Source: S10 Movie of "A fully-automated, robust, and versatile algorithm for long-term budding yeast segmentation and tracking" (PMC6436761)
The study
The authors present software that outlines individual Saccharomyces cerevisiae cells in time-lapse images and follows each one over time, and they test it on several imaging conditions and cell shapes. The program starts at the last time point and works backwards, using each segmentation as the seed for the next image.

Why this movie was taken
It is the bright-field test case. Cycling diploid cells (strain PK220) grow in SCD, a glucose medium, in a microfluidic chamber at 25°C, imaged with a 40X objective every 3 min for 5 h. Right panel: the bright-field images. Left panel: the same images with the computed outline of each cell overlaid (label misspelled "Brigth Field+Segmentation"). Outline colours only tell cells apart; they are not fluorescence, and no fluorescent marker is shown. Printed clock: 003 to 300 min over 100 frames. No scale bar.

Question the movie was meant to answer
How well do the computed outlines match the individual cells in bright-field images, and do they stay with the same cells over time?

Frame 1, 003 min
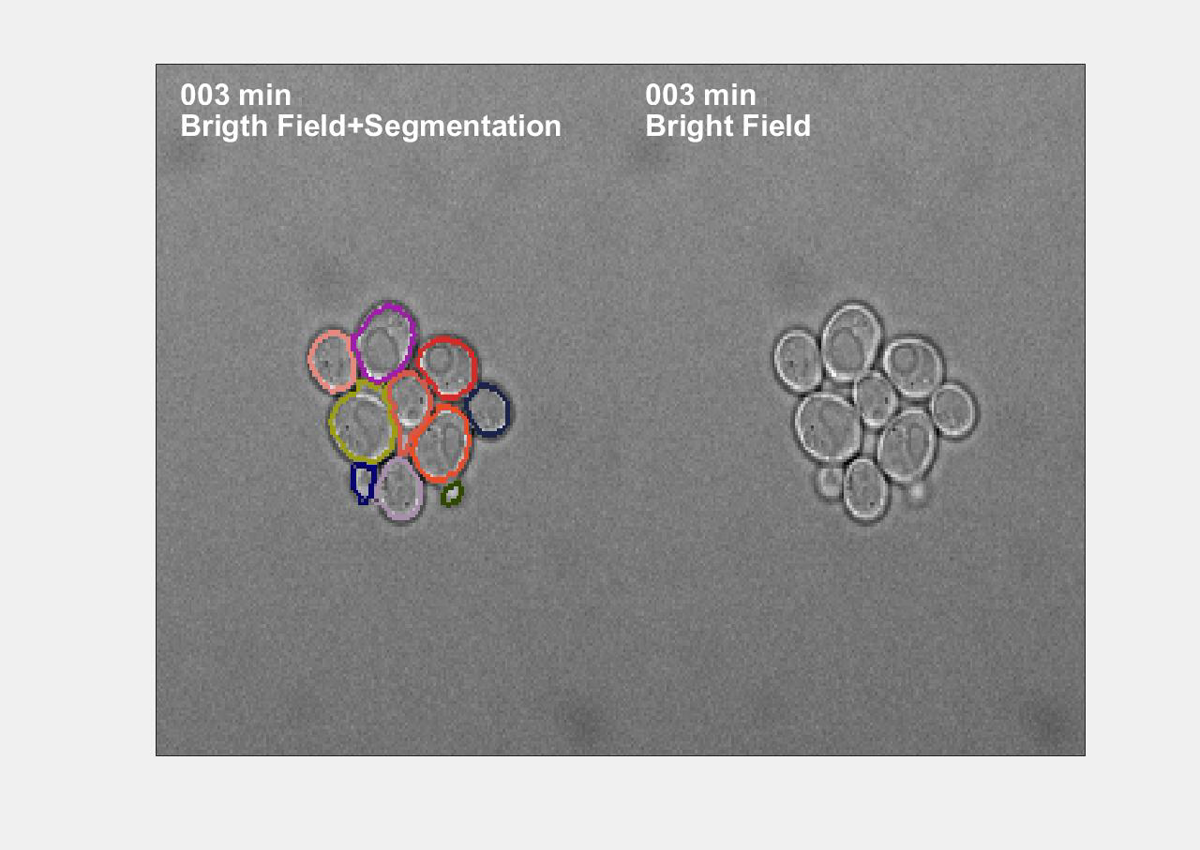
The system is a small clone of diploid budding yeast growing in glucose. Each cell is held in shape by a stiff wall under turgor and divides asymmetrically. Around Start, Cdc42 marks a site on the cortex, actin cables carry secretory vesicles there, and a bud grows while the mother's size changes little. After mitosis, a septum separates the two, and the smaller daughter usually grows longer before budding. Diploids tend to bud from either pole, and in a shallow chamber daughters stay pressed against their relatives.

The colony now holds eight sizeable cells and two much smaller bodies at its lower edge, probably buds, though bright field cannot show which mother each belongs to or whether cytokinesis is complete. The mix of sizes suggests an unsynchronised population. The larger cells contain a big round compartment, most likely the vacuole, and tiny dark granules that may be lipid droplets.

Contrast comes from refraction at the cell edge, so the outlines follow the large cells well. They fit less well where that edge is weak: the central cell's outline runs into the gap between neighbours, and one small body is drawn angular although it looks round. Because tracking runs backwards, this frame is its endpoint, where future mothers are fewest and buds smallest.

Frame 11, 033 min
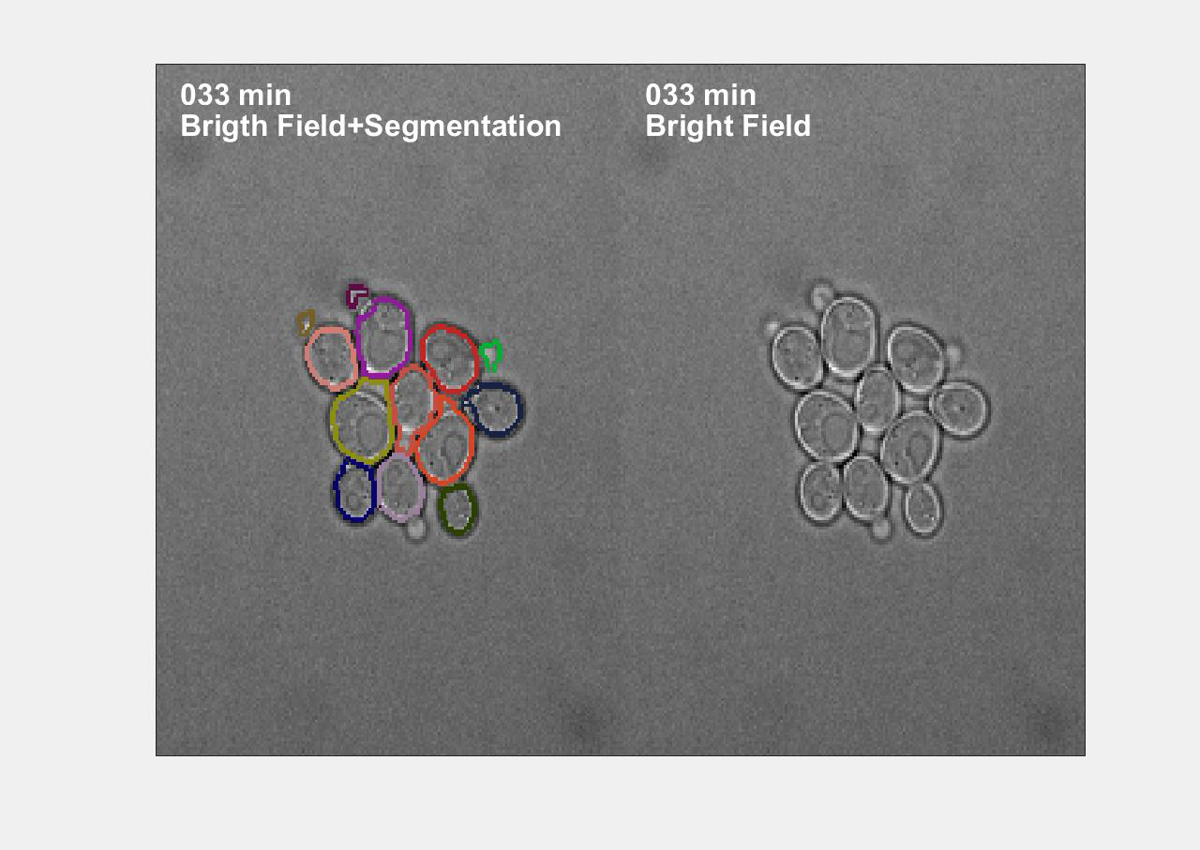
Four cells have passed Start and begun budding: the bottom cell first, by about 15 to 18 min, the top cell by 18 to 21 min, then the upper-right and upper-left cells by about 24 to 27 min. Each bud sits on the outward face of its mother. Distal-pole budding, common in diploids, could explain this, though buds in the crowded interior would be harder to see. Underneath, Cdc42-directed secretion and local wall loosening probably let turgor push out each new bud.

The two small bodies at the lower edge grow fast into oval, granule-containing cells, while the large cells above them change little and make no visible new bud. That supports the reading of buds fed by those two mothers, but separation remains unresolved.

Outlines follow the growing buds but lag at emergence by unequal amounts. The two upper side buds are outlined by 30 min, within about 3 to 6 min, whereas the top bud waits until 33 min and the bottom one, the oldest, still lacks an outline. Outline onset would therefore date bud emergence late.

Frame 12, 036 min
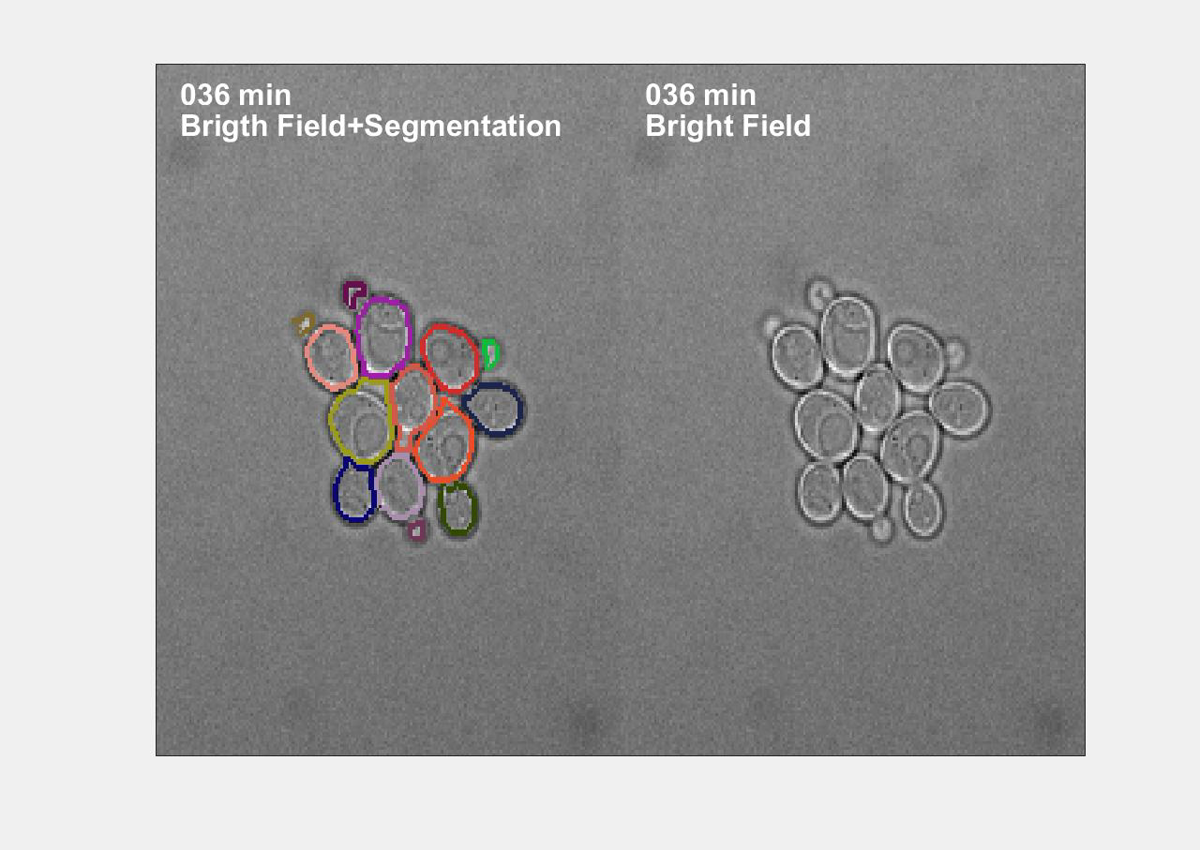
The four young buds are still in early outgrowth, and no further cell visibly buds in these 3 min. The bottom cell's bud stays attached at the same outward site and is hardly larger than before, while the top bud now shows a clearer rim around a darker interior. That is probably because it has become large enough for its wall to refract light like a mother's. Growth this slow over one interval is expected, since a bud usually takes an hour or more to fill at 25°C, with vesicle delivery at its tip adding wall and membrane little by little.

The real change is in the tracking: the bottom bud gains its first outline, about 18 to 21 min after it became visible. Run backwards, this is where the program loses a bud too small and low in contrast to seed the preceding image. The lower-left cell's outline also grows a spur toward the large cell above it, though the cell itself keeps its oval shape.

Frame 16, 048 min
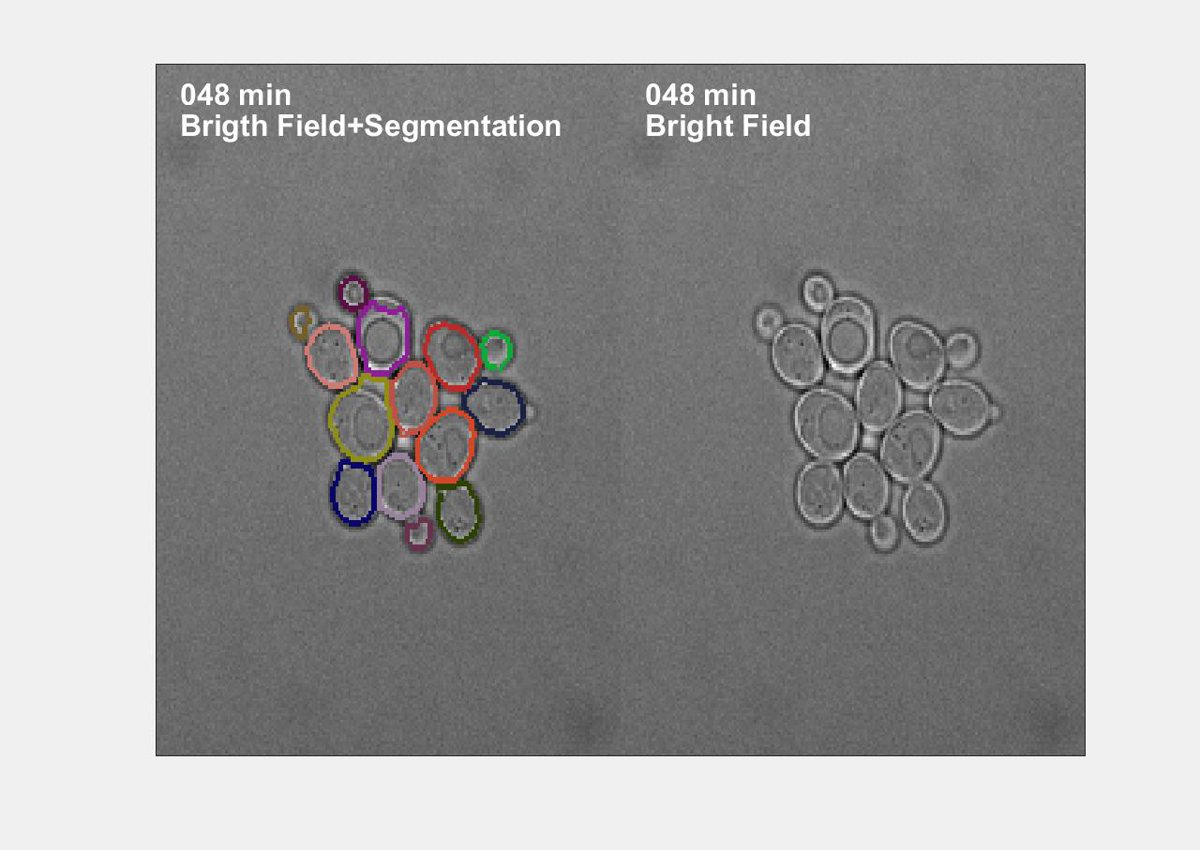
A fifth cell has now started to bud. The right-hand cell pushes a tiny bump from its outward pole, hinted at by 39 min, visible by 42 min and distinct by 45 to 48 min, so it probably passed Start later than the four earlier budders. Its position, opposite the cell's colony-facing end, again fits distal-pole budding, though free space outside could also favour detection there.

The four older buds swell into rounder bodies with clear rims, while their mothers change little in size, as expected if secretion is directed into the bud. The lower-right small cell also keeps enlarging. In the top mother, the round compartment becomes large and sharply bounded by 48 min. Vacuole lobes may have fused or rearranged, but a focus change could sharpen the same edge.

Outlines now ring the older buds better, but miss the new one. From 39 min the top mother's outline cuts off its upper cap, probably drawn to an internal edge, whereas the central cell's outline finally leaves the intercellular gap.

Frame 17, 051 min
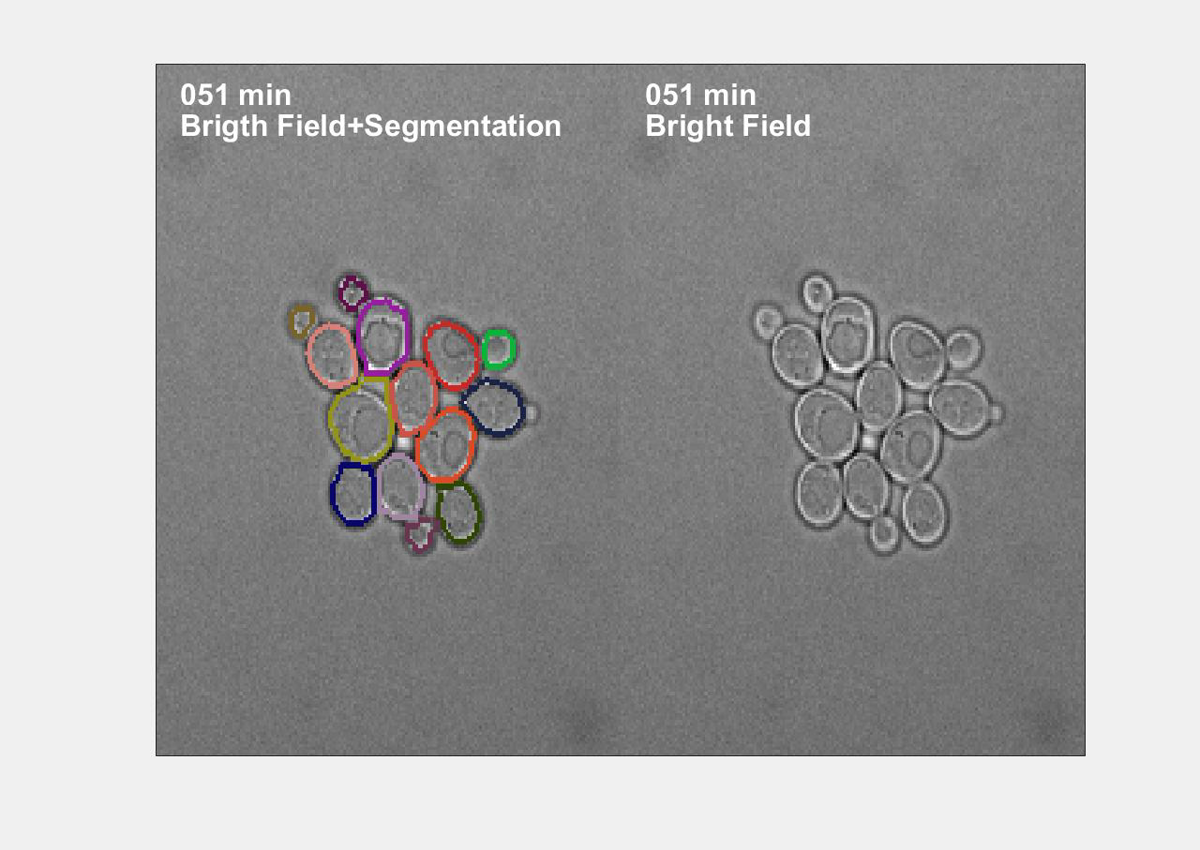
The colony stays in the same phase of bud growth, and a sixth bud probably joins the five on the outside. The right-hand cell's bud persists at the same outward pole, perhaps slightly larger. In the gap between the central cells, a compact spot that began to stand out at about 45 to 48 min is brighter and rounder at 51 min. The buds at the colony's edge also began as small bright spots without a rim, so this is probably a bud in the crowded interior. The central cell is its likeliest mother, being the only large cell with no other bud, but the join is hidden. The older buds hardly change, as expected for 3 min of wall and membrane delivery.

The top mother's large round compartment loses its crisp edge and now looks irregular along its upper side. A vacuole can change shape within minutes, but a small shift in focus would look the same, and no vacuole marker is present to decide.

The top mother's outline recovers most of its upper cap although the cell has not grown. The bottom bud's outline becomes notched and spurred while the bud stays round, and the two newest buds are missed.

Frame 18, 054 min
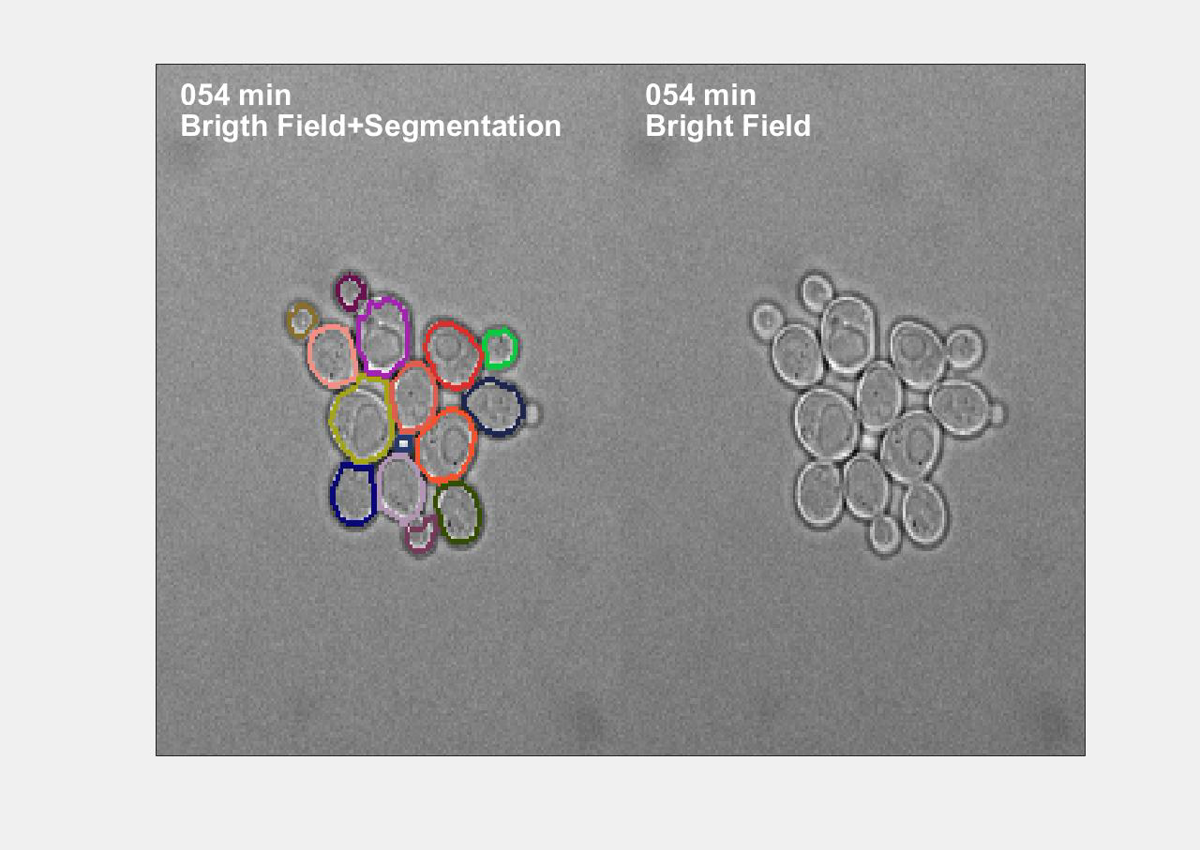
The five outer mothers continue to feed their buds. Growth shows best in the right-hand cell, whose young bud is slightly larger and more distinct at the same outward pole, as expected if secretion remains focused there; the older buds barely change. The vacuole-like compartments keep altering shape: the top mother's is now bounded by a curved edge across the cell, and the upper-right mother's looks rounder. Remodelling or small focus changes could both explain this.

The bright spot between the central cells gains its first outline. It is as compact and bright as at 051 min, clearly sharper than the evenly grey gap it replaced and than the neighbouring gap beside the upper-right mother, which has not changed. That favours a young bud over light refracted between curved walls, although it still has no rim of its own. If so, the program picked up this hidden bud within about 6 to 9 min, while the older and more exposed right-hand bud still lacks an outline.

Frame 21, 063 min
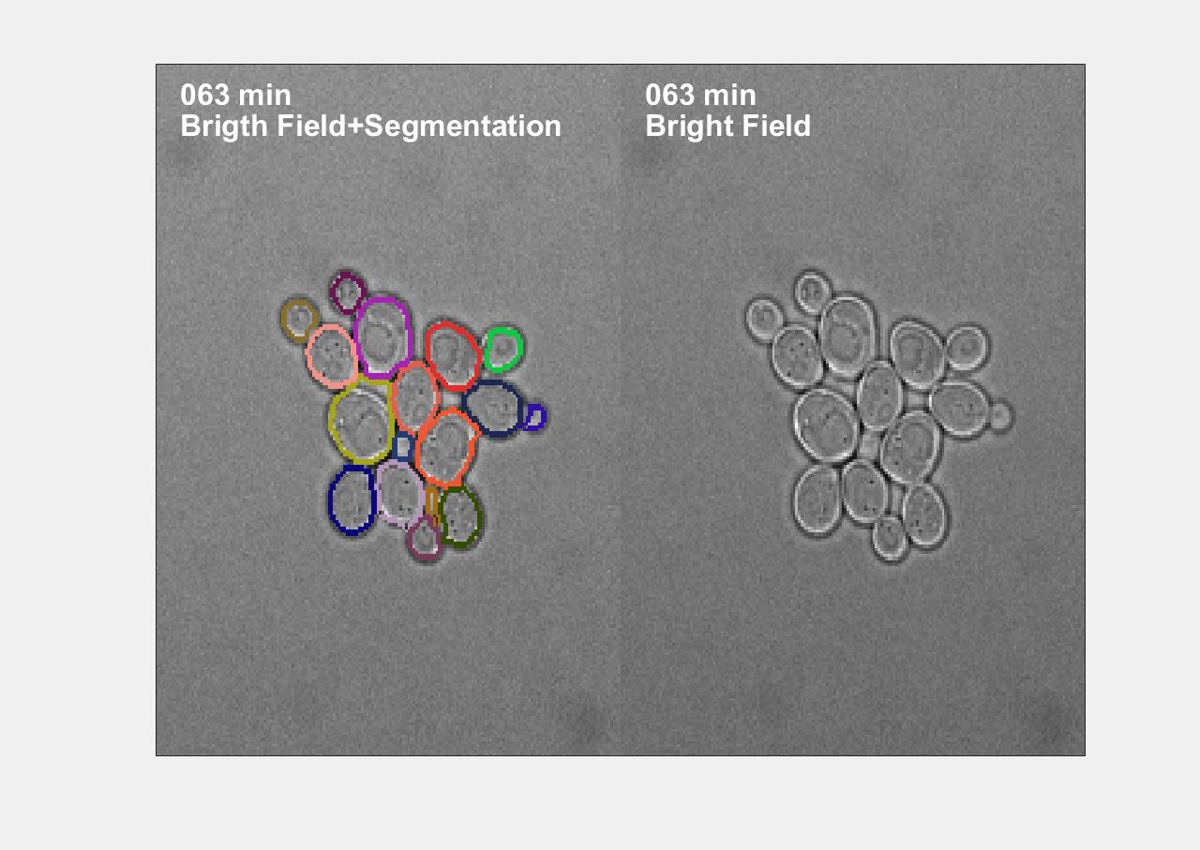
The four older buds keep filling, and the colony opens outward as they expand while their mothers stay about the same size. The upper-right bud is clearly larger, and the bottom bud has lengthened into an oval now pressed against the lower-right small cell. Small dark granules show in some buds, notably the top one. In budding yeast, organelles are carried into the bud by Myo2 along actin cables, so this may be cytoplasmic inheritance, though many mothers' granules also look sharper by 063 min and focus may contribute. The right-hand cell's young bud grows only slightly.

Inside the colony, the spot between the central cells dims and broadens into a larger patch. The outer buds passed through the same change from bright spot to wider body as they grew, so this is probably a bud filling its gap.

The right-hand bud gains its first outline at 057 min, about 15 to 18 min after it appeared. The outline starts as a sliver and becomes rounder, though the bud was round throughout. From 060 min a narrow outline also fills the cleft above the bottom bud, where no body or wall is visible, so it is probably a gap.

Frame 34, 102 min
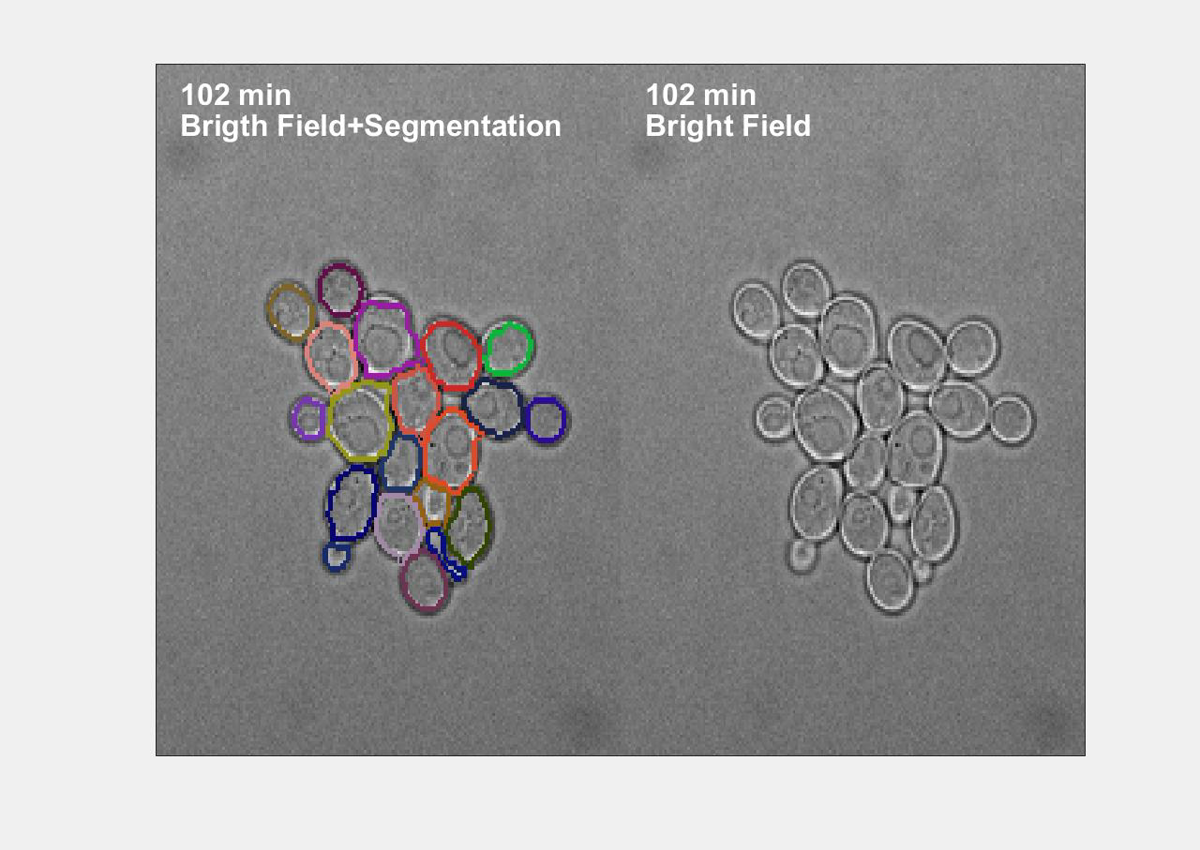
The colony enters a second wave of budding while the older buds keep filling, the upper-left and bottom ones now approaching their mothers' size. The large left cell puts out a bud on its outward face by about 72 min. The lower-left cell follows at its lower tip by about 84 min, and the lower-right cell shows a tiny bump by about 84 to 87 min. Those last two were the small bodies of the first frame. Their own budding implies they were independent daughters by then, having probably grown before passing Start, as Whi5/Cln3 size control predicts. If the left cell mothered the lower-left one, its earlier rebudding fits the usual mother-daughter delay.

Inside, the body between the central cells gains its own wall and granules. In the cleft above the bottom bud, a new bright spot appears by about 84 min and becomes a rimmed body by 96 to 102 min; its mother is hidden.

The new outward buds are outlined, but the cleft carried an outline from 060 min, over 20 min before any body was visible there. Another outline stretches from the cleft to the lower-right bump, merging gap with bud, and the top mother's cap is cut off again.

